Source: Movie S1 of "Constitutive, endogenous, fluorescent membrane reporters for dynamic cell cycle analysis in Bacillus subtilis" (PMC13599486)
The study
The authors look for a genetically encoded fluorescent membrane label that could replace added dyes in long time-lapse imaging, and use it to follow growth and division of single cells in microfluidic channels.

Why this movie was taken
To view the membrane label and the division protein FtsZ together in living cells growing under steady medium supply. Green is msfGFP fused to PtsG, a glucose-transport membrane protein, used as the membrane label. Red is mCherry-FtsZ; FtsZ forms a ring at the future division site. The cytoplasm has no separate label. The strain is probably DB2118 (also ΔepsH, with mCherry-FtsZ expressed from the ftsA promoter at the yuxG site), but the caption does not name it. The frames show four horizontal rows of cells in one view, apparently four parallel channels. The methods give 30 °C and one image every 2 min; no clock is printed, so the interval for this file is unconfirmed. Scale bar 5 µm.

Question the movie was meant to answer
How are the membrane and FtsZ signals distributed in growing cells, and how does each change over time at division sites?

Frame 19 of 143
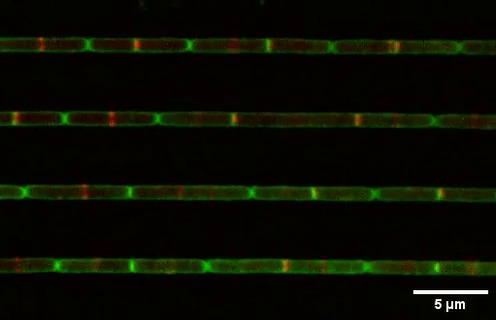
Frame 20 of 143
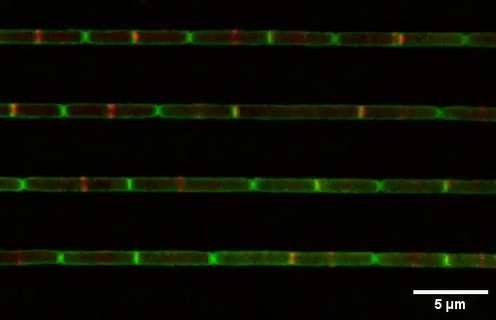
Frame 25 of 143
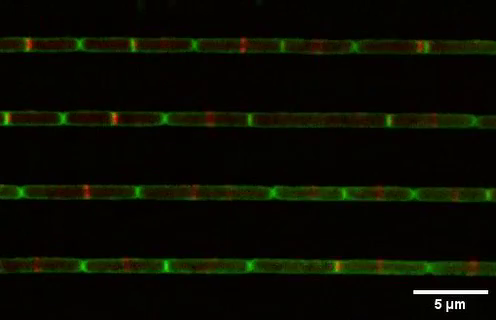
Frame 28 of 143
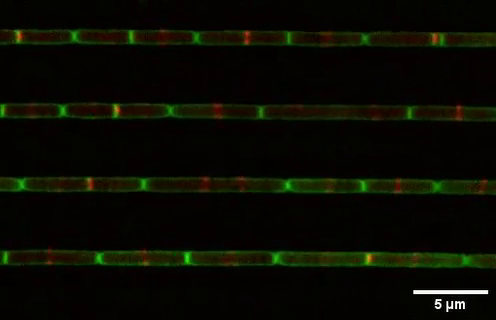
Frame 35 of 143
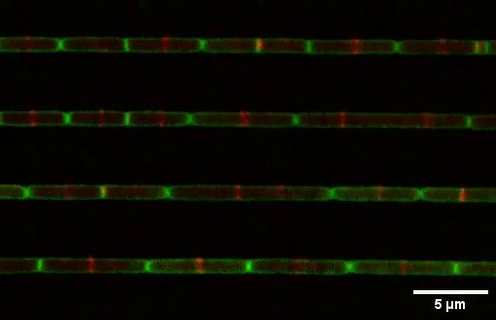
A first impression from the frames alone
One stretch of cell body grows about fourfold without ever holding a stable FtsZ ring, while the rest of the same cell divides. Seen: a faint FtsZ band appears at about 42-43% of this cell by frames 13-17 and stays at that fractional position until it becomes a septum around frames 61-65. The segment to its left grows from roughly 3 µm (frame 13) through about 5.7 µm (frame 45), 8 µm (frames 61-65) and 10 µm (frame 71) to about 12 µm (frame 78). It shows only diffuse FtsZ and is still ringless when it leaves view near frame 96. The two sister compartments assemble or divide nearer the normal schedule. The notes treat the three-way division and the later ringless daughter as separate events; read together, the same physical region fails to assemble a ring for about two length doublings, before and after it becomes its own cell. Inference: the block is local and passed through division. FtsZ shortage is unlikely because diffuse signal remains and neighbouring regions make rings. Candidates are unsegregated or damaged DNA, locally high Min activity, or a missing positive site mark. Block of constriction alone would leave a ring, so it does not fit simply.

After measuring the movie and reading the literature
One bacterial cell grew long without division ring
In 1 cell of one movie, a Bacillus cell and the part of its mother that became it lengthened almost fourfold at normal speed without building the FtsZ ring needed to divide; why is untested.

First, what cannot be tested: this strain has no DNA, Min or damage label, so the cause is open, and the full event was found in 1 cell of one movie.

A B. subtilis cell normally builds one FtsZ ring at its middle and divides. Here ring onset came at a median 4.4 µm (95 onsets, maximum 9.33). One cell in row 3 departs from this. Its mother grew from 6.9 to 17.9 µm and kept rings at 0.43 and 0.7 of its length, none in the long left part. That part grew from 3.1 µm (frame 13) to 7.8 µm (frame 61), became a cell, and reached 11.7 µm at frame 79 at normal speed, without a ring. Membrane at the poles stayed sharp. After frame 78 only its left part is in view.

A matched timing test makes it an outlier. Counting from loss of FtsZ at the newer septum, 68 of 68 control onsets came by +2 frames; the target had none at +10. Two other row 3 cells had none at +7 and +8 when they left view, so mild lateness occurs. Row 2 holds one partial case: a segment ringless from 5.9 to 9.3 µm that then recovered.

FtsZ was not wholly diffuse. A weak mid-segment excess reached 4.0±0.4 by frames 45-60, became patchy and dispersed. Its size is ordinary: control cells before ring onset range from 0.7 to 5.2. So the expected site seems recognised but did not mature.

The reader's inference of one local block carried through division is only partly supported. Before division, competition with the mother's two rings may be enough; it is known in minD cells. Yet most control rings began before the old ring had gone. After division, a sister from the same cytoplasm made a ring, which points to something local, and an unresolved chromosome is my first choice. Against this, red per length is low, 24.9 against 28.9 in other long compartments, so too little FtsZ is a serious rival. YneA fits poorly, since it leaves rings in place.

The paper shows averages and one normal cell (Fig S4); Fig 4 could not be opened. The nearest work opened is PMC7078482. What is new is one measured wild-type-Min case, not a rule. A test would pair FtsZ with a nucleoid label over thousands of cells.

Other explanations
1. Lower FtsZ in this cell (25%, raised on recheck). For: mean red per length 24.9±1.0 vs 27.8±3.0 (ringless row neighbours), 29.1±1.8 (ringed), 28.9±2.4 (all others >7 µm), 27.6 (row 2 long cells, f1-35); diffuse level not raised (24.9 vs about 26) although none is in a ring. Red per length does not fall with length in controls (27.3 to 30.2), so pole geometry does not explain it. Against: display-scaled, background-subtracted video; untagged FtsZ unseen; before f61 the segment shared cytoplasm with segments that had rings. The first reader's 'FtsZ shortage is unlikely' is too strong.
2. Only a late ring (15%, lowered). For: row 2 recovered at 9.3 µm; two other row 3 cells were late at the right edge; the cell leaves view. Against: 0 of 68 control onsets later than +2 frames, target none at +10; no ring in the visible part to f95.
3. SOS through YneA (5%). Against: YneA overexpression leaves Z rings in place. Other damage routes open.
4. High local Min (5%). For: no ring. Against: the weak accumulation sat mid-segment, where Min should be lowest. No reporter.
5. Missing positive site mark (5%). Against: FtsZ gathered at about 0.47 to the normal pre-ring level.
6. Focus loss, splice: excluded. Bleaching: neighbours in the same frames make bright rings.

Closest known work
NEAREST OPENED: PMC7078482, same group and device. Same: rings compete for FtsZ; occasional long waits give very long cells that then divide several times. Differs: that is a minD mutant with persistent rings; the passages read do not follow a ringless stretch through division. Left as new: one measured case, in a min+ reporter strain, of a ringless stretch followed from mother into daughter.
PMC7858058 (opened): rings appear when DNA between chromosomes falls to about 64%; loose FtsZ in noc comes from an existing ring and ends in a ring. Here none followed in view.
PMC6852036 (opened): blocked early replication reduces midcell rings through nucleoid form; imposed block, rings mostly off-centre rather than absent.
PMC13396833 (opened): YneA stops division with Z rings present; opposite FtsZ state.
PMC5061873 (abstract only): E. coli filaments deprived of FtsZ keep potential sites and recover.
PMC8079713 (abstract only): FtsZ treadmilling and Z-ring condensation.
PMC12403567 (abstract only): forced ComK blocks replication and division, elongated cells.

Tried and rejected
Repeated frames or splices: none. Focus loss: poles sharp. Change of material: ring fractions fixed, growth steady. Slow or dying cell: doubling 29-35 frames. Second full case: none found; one partial (row 2). Abnormal mother ring: about 50 frames vs median 40, 5-95% 18-61, n=26, so not abnormal. Weak band as a special abortive structure: rejected on size, within the control range. My earlier statement that time since cytokinesis was within the normal range: withdrawn after the matched timing test. My earlier pole-geometry excuse for the low red: withdrawn. My earlier view that segments beside a ring are simply always ringless: narrowed, since most controls start a ring before the old one is gone. Several short ringless hits (row 2 f11-23; row 3 f3-10) are segments beside maturing rings. Movie S2 is too short of long cells to serve as a control.

